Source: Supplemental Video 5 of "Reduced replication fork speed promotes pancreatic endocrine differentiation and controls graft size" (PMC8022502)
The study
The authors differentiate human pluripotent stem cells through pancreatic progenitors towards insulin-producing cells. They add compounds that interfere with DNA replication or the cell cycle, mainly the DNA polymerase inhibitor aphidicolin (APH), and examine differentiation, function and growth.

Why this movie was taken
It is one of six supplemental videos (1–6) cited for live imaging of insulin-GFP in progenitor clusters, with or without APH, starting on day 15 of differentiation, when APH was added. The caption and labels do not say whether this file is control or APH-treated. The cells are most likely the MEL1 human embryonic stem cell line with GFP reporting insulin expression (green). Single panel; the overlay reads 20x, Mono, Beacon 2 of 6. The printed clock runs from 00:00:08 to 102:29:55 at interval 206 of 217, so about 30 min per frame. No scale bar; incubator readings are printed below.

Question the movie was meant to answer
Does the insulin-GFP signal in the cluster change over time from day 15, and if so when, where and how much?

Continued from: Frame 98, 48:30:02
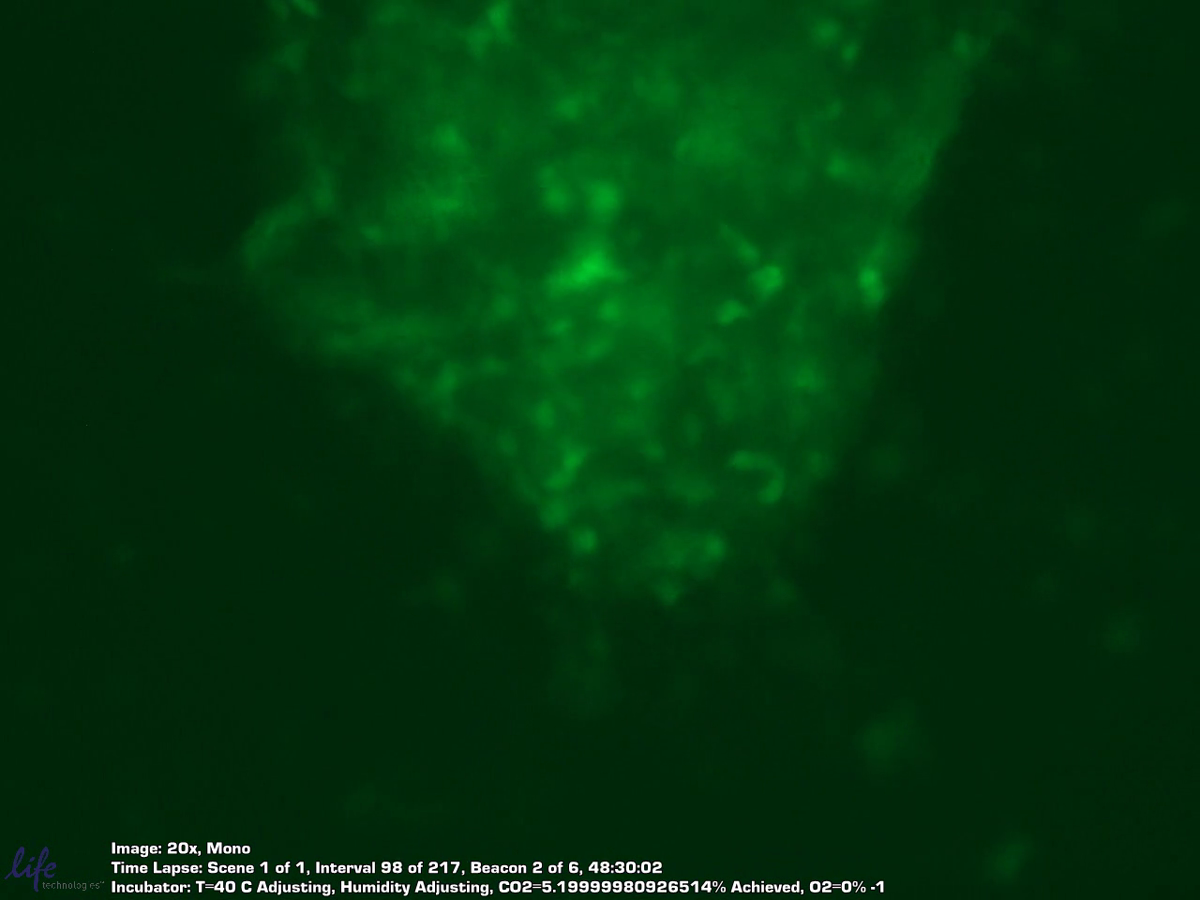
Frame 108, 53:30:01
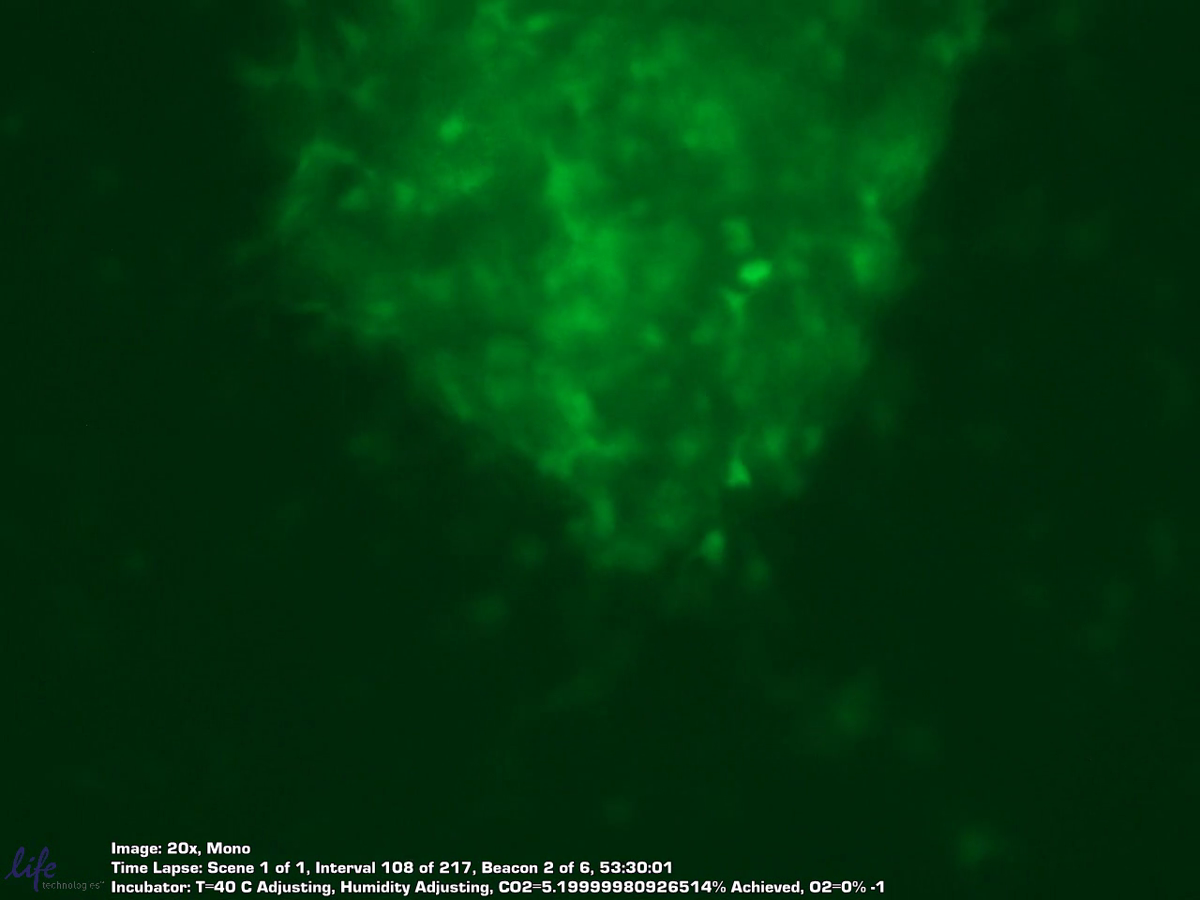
Reporter signal keeps building through the tissue while contraction slows. GFP in the core rises by about a third at an even pace while the medium stays dark. That fits GFP accumulating in many cells at different depths, but thickening of a contracting tissue or a focus change would also brighten and blur it. The lower tip retreats by less than one cell width, rounding into a small lobe by 52 hours, and the left corner draws inward, leaving faint strands outside that may be attachments under tension.

The central triangular patch loses its outline from about 51 hours and merges into the wider glow, so it was not a lasting compact aggregate. The three cells toward the right margin remain neighbours: the middle one becomes compact and bright, the upper one shortens, and the lower one points a narrow extension toward it, possibly making contact. Near the lower right margin, a hook-shaped signal shortens by 50 hours, and a compact cell stands out there by about 52 hours. Its shape changes fit remodelling better than division.

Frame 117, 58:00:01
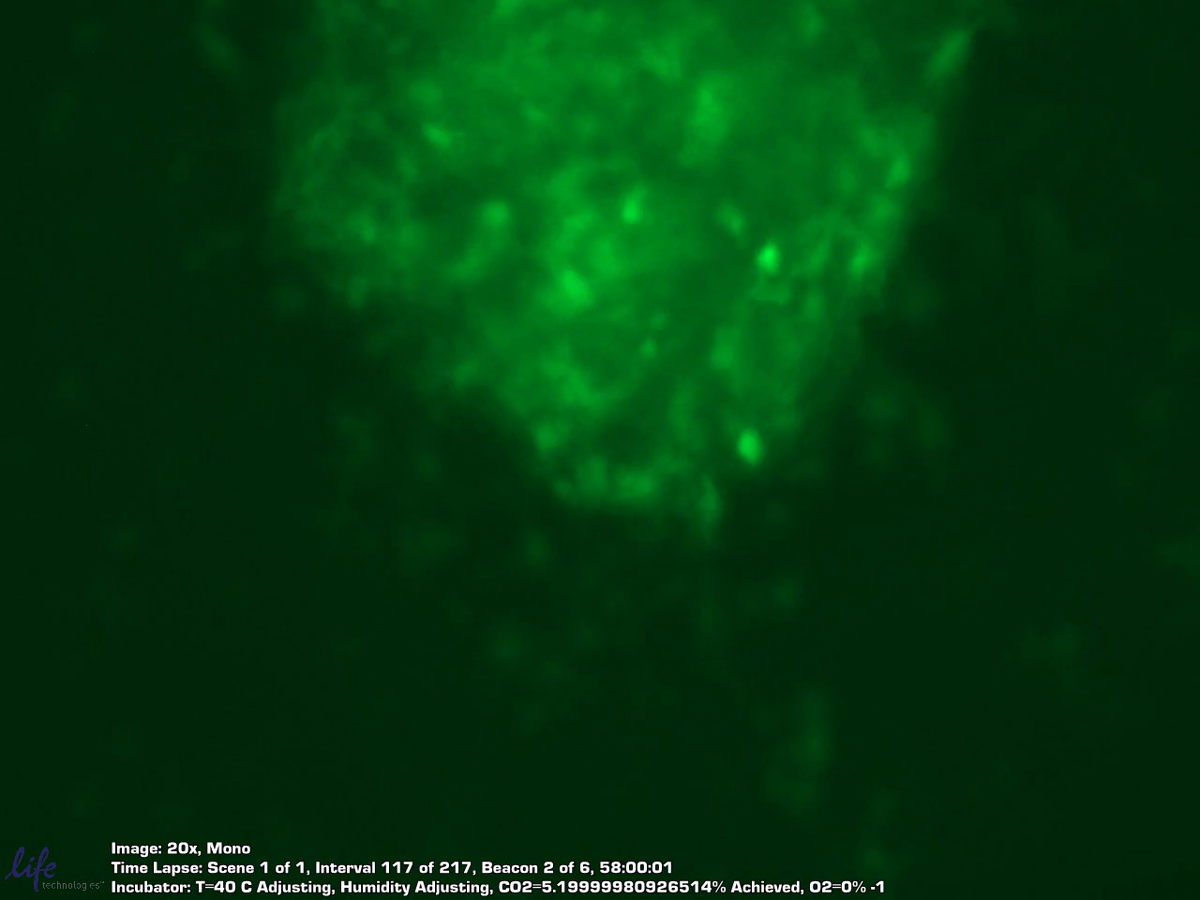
The tissue keeps contracting and rounding rather than settling, so the slowing I described was at most partial. The lower tip retreats about one and a half to two more cell widths, and by 56 hours its narrow lobe has become a broader, blunter edge lined with GFP-positive cells. The ragged left corner also draws in and smooths, while the right margin barely moves and stays straight, perhaps because it is still anchored there. Uneven shortening would explain this, and faint cells remain outside, below the tip.

The core's reporter signal rises by about another fifth, continuing the same steady climb, but in the lower tissue it has almost stopped rising as that region empties. In the centre, two compact signals stand out by about 56 hours and persist. They sharpen within an hour or two, so movement into focus or packing is likelier than fresh insulin-gene activation.

Of the three neighbours near the right margin, the lower one shortens, comes to lie against the bright middle cell by 56 hours, then flattens and dims beneath it. That suggests contact, though overlap in depth could look similar. The compact cell at the lower right margin rounds and brightens without dividing.

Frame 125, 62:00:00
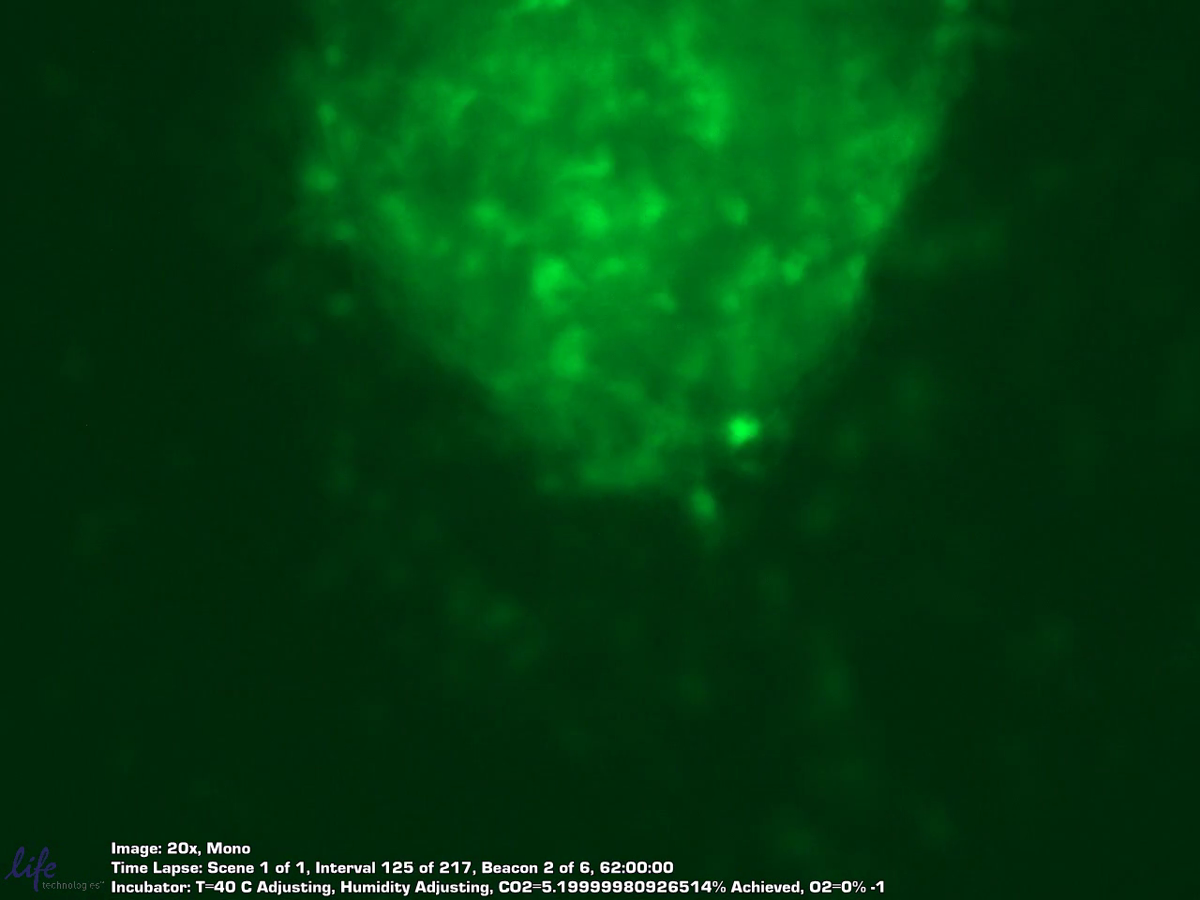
The tissue keeps tightening, now more evenly: its lower left edge straightens, the left corner edges inward, and the lower right margin, which I had thought might be anchored, also pulls in slightly and smooths. The tip retreats by less than a cell width. One GFP-positive cell there, a tapered bump at 58 hours, stands outside the edge by about 60 hours and stays there, probably because it is still adherent as the tissue withdraws.

Reporter signal in the core rises by about a further sixth, at much the same pace as before. The extra brightening from about 61.5 hours also lifts the cell-free medium slightly, so it is partly background and not a burst of insulin-gene activity. More bright patches appear between and around the two central signals. Continued GFP accumulation is likely, but thickening would add to it, and the blurring tip suggests some focus change.

The bright middle cell near the right margin dims within about 1.5 hours and becomes part of an irregular row. That is too fast for loss of stable GFP, so it probably reshaped or left focus. The compact cell at the lower right margin briefly extends a small projection, then rounds up, brighter and undivided.

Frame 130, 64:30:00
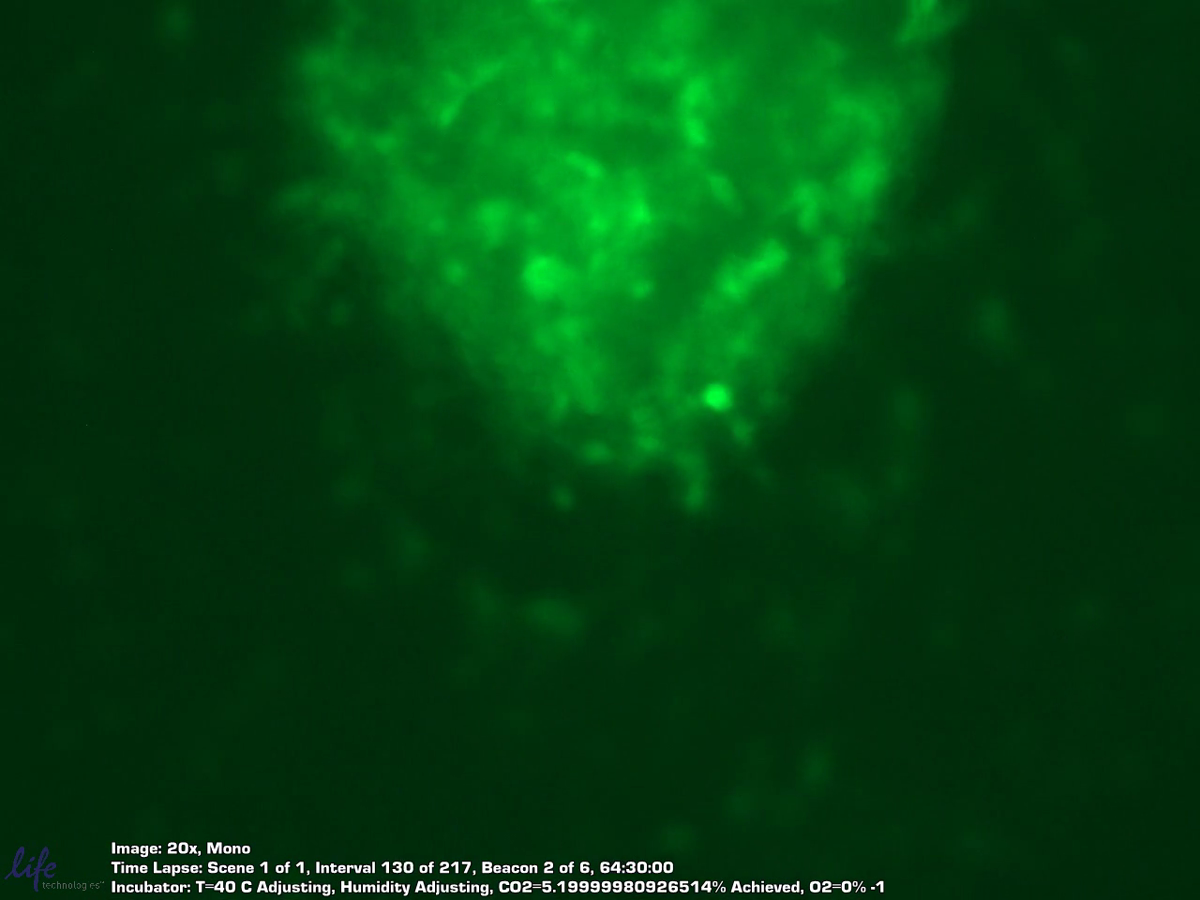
The tissue is still drawing inward, but its edge is loosening in places rather than rounding smoothly. From about 63.5 hours, the lower tip and left corner become ragged with small GFP-positive projections, while the tip retreats only about one cell width. Surface cells probably cling to their attachments as the tissue shortens, although a focus change could reveal such an edge. The cell left outside the tip lengthens back toward the tissue and seems to rejoin it by 64 hours, so its separation was not lasting.

The compact cell at the lower right moves inward by about one cell width, probably carried by the tissue, and remains undivided. Nearby, the irregular row becomes a continuous, thicker bar between 62.5 and 64.5 hours; several insulin-expressing cells may be aligning, or one may be elongating. Above it, a thin streak, possibly a process, appears by 63.5 hours, then shortens. Reporter glow rises modestly, giving no clear evidence of a new burst of commitment.

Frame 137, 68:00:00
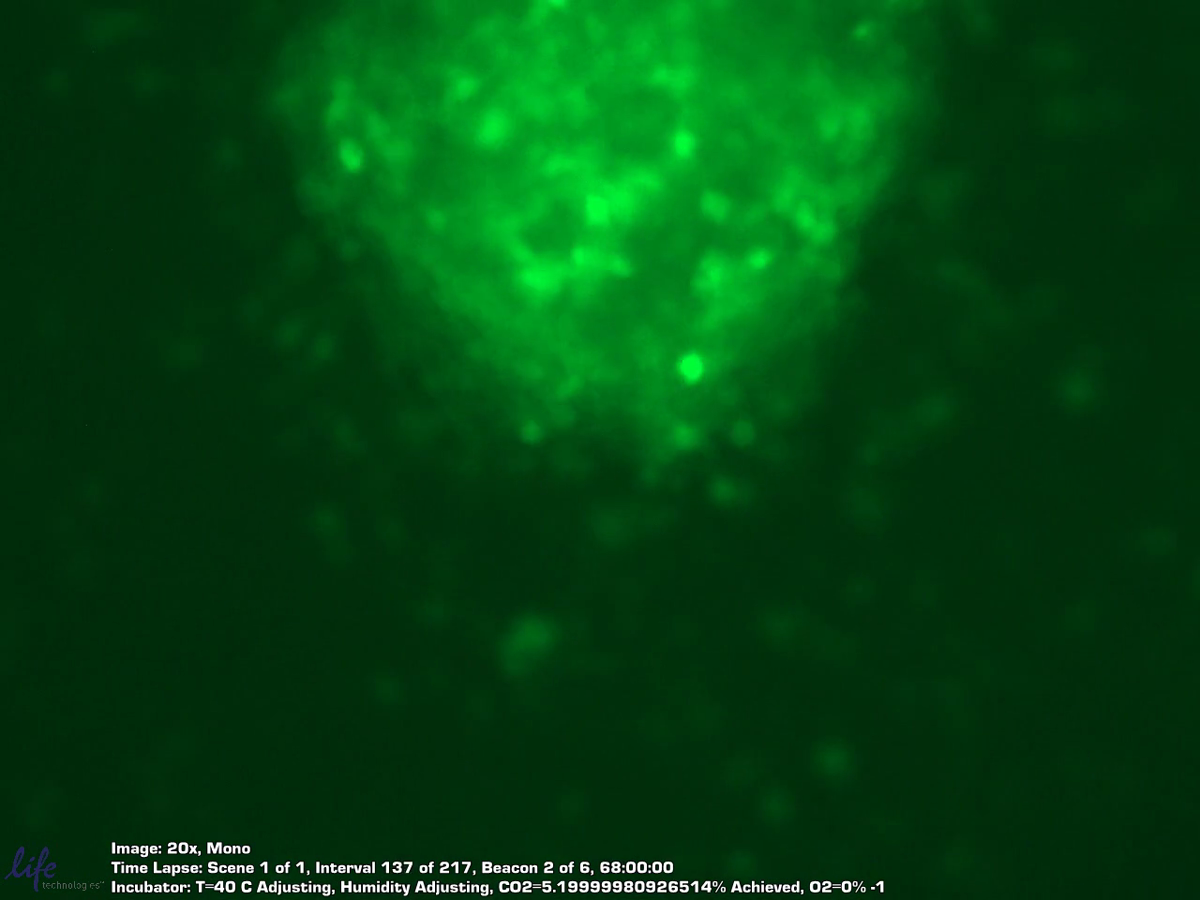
The tissue keeps shortening, and its ragged edge is resolving into separate cells. The tip retreats by about one cell width, while its GFP-positive projections give way to a few small, round, dim cells just outside; the left corner smooths similarly. These cells have probably lost contact as the tissue withdrew, though rounding could also mean stress, and a focus shift could sharpen them.

The bright compact cell at the lower right projects inward by 65.5 hours, elongates, moves about one cell width and rounds up by 67.5 hours, still undivided. Its dim neighbour barely moves, so I would now favour active migration over my earlier "carried by the tissue".

In the centre, insulin-expressing cells form a loose ring around a darker core by about 67 hours. The core could be GFP-negative cells or a cavity, and overlap in depth could mimic the ring. The bar breaks up by 66 hours, so it was transient. A bright cell emerges at the left margin within about an hour, too fast to indicate new insulin-gene activation; overall glow rises only slightly.

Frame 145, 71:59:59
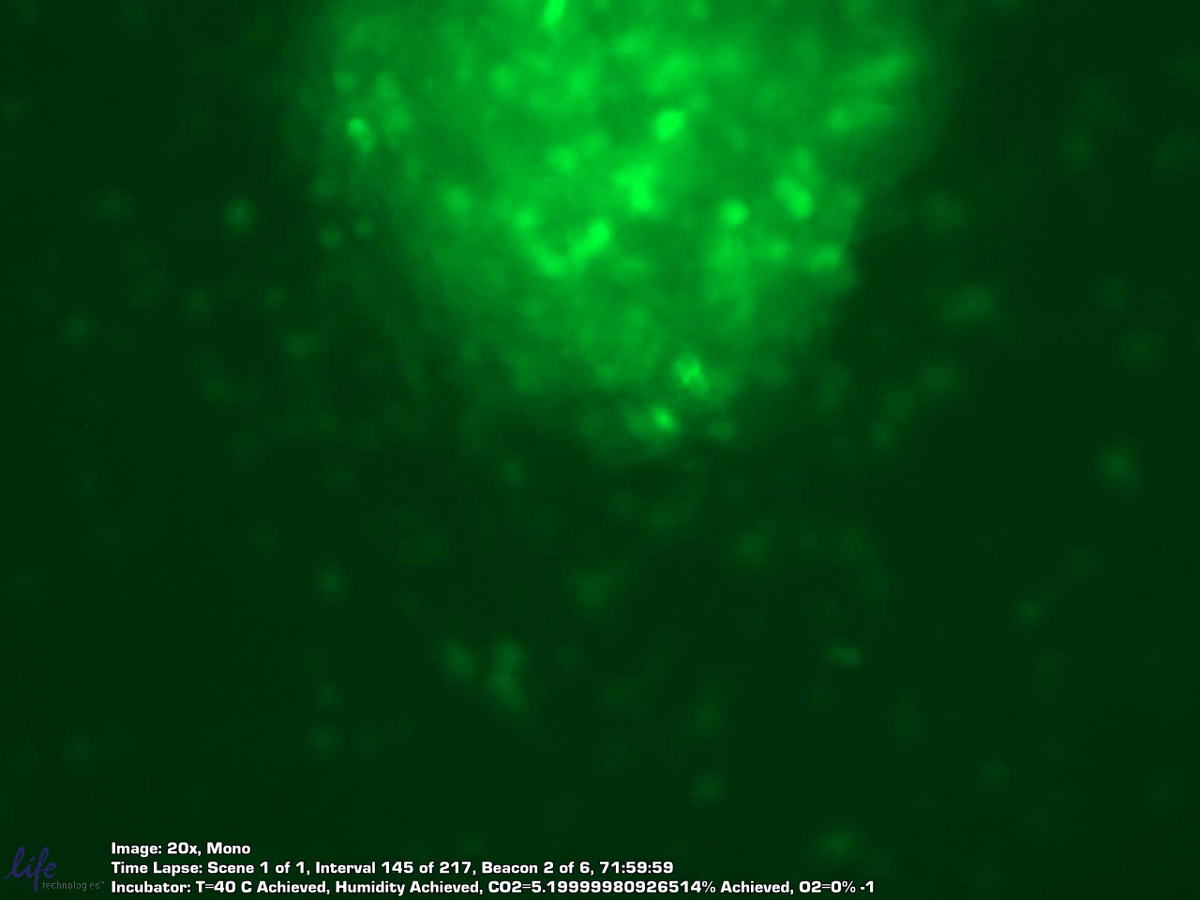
The tissue's reporter signal has levelled off, and it is shedding cells while its edge closes up behind them. GFP in the core is about the same at 72 hours as at 68, ending the long rise; new production may be balanced by loss of cells, or most cells able to activate insulin may already have done so.

By about 70 hours the ragged tip becomes smoother, then barely retreats, while the left side draws inward by up to a cell width. One small round GFP-positive cell at the tip separates by 70.5 hours, moves farther out and blurs. More faint spots surround the tissue, and the dim body well beyond the tip resolves into two or three. Weakened adhesion under tension probably releases cells, although dying cells or debris and a focus change could contribute.

The bright compact cell at the lower right stops migrating, dims by 69.5 hours and becomes irregular and star-like by 71.5 hours. Spreading with short processes is likely, but blebbing and early death would look similar. Its dim neighbour below brightens, without evidence of division.

In the centre, the ring opens by about 69.5 hours and its cells realign into an oblique, then V-shaped chain, so a stable cavity now seems unlikely.

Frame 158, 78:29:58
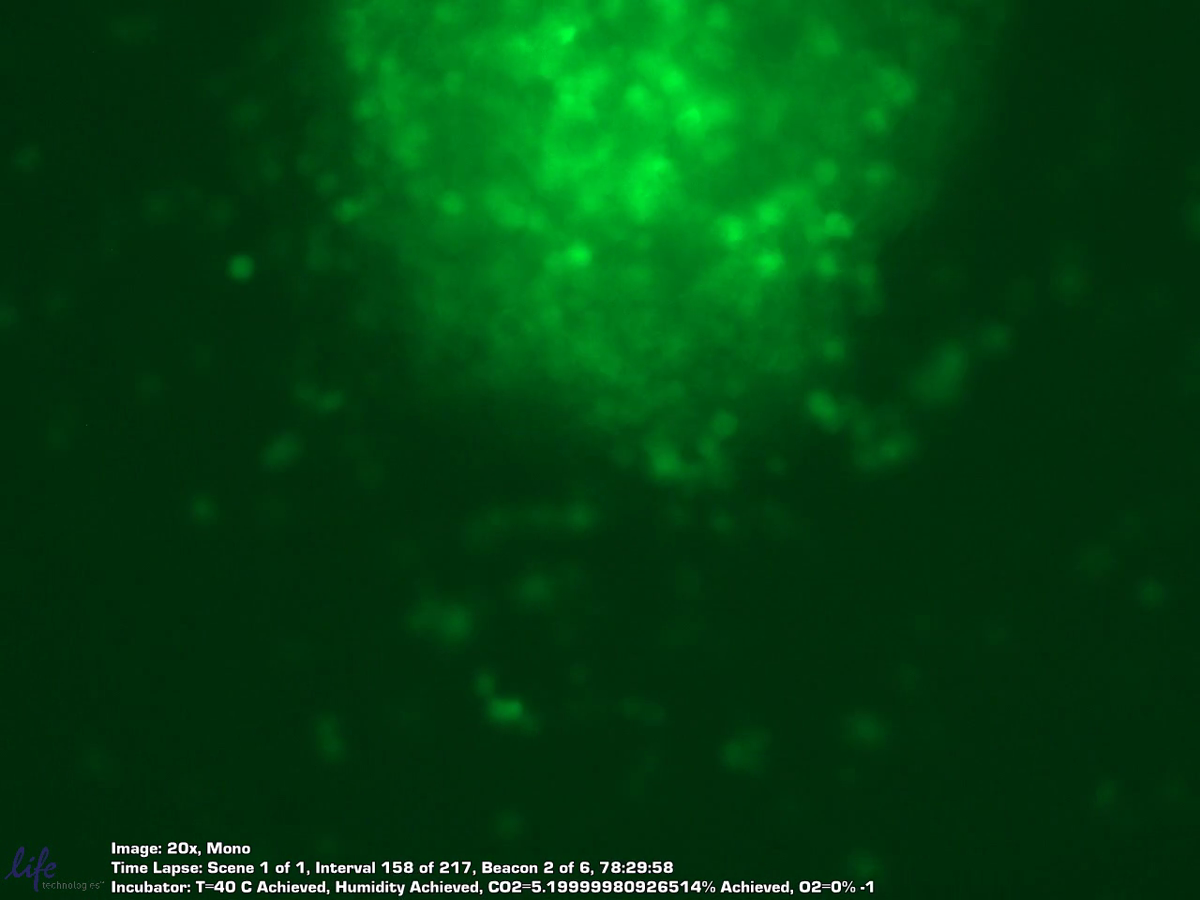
The tissue stops contracting at its lower end and loosens instead, while its reporter signal holds at a plateau and only begins to slip at the end. From about 74 hours, cells around the tip separate into small round bodies, some now one to two cell widths beyond its earlier position, and by 77.5 hours a broken arc of GFP-positive cells and clumps lies outside the lower right margin. Cells probably keep losing adhesion, although drifting debris or cells coming into focus could add to the arc.

The star-like cell loses most of its signal within an hour and never clearly returns; its neighbour fades by about 74 hours. Rupture with GFP leakage would explain this, making early death more plausible than my favoured spreading, but departure from focus remains possible.

Deeper in, the V-shaped chain breaks up by 73 hours, leaving one persistent compact cell. Near the right margin, several insulin-expressing cells round up and stay close but distinct, suggesting loose association. More compact signals appear in the centre by 77.5 hours, but the overall glow does not rise, staying nearly flat to 78 hours and then dipping. Any new commitment is therefore at most replacing signal that is being lost.

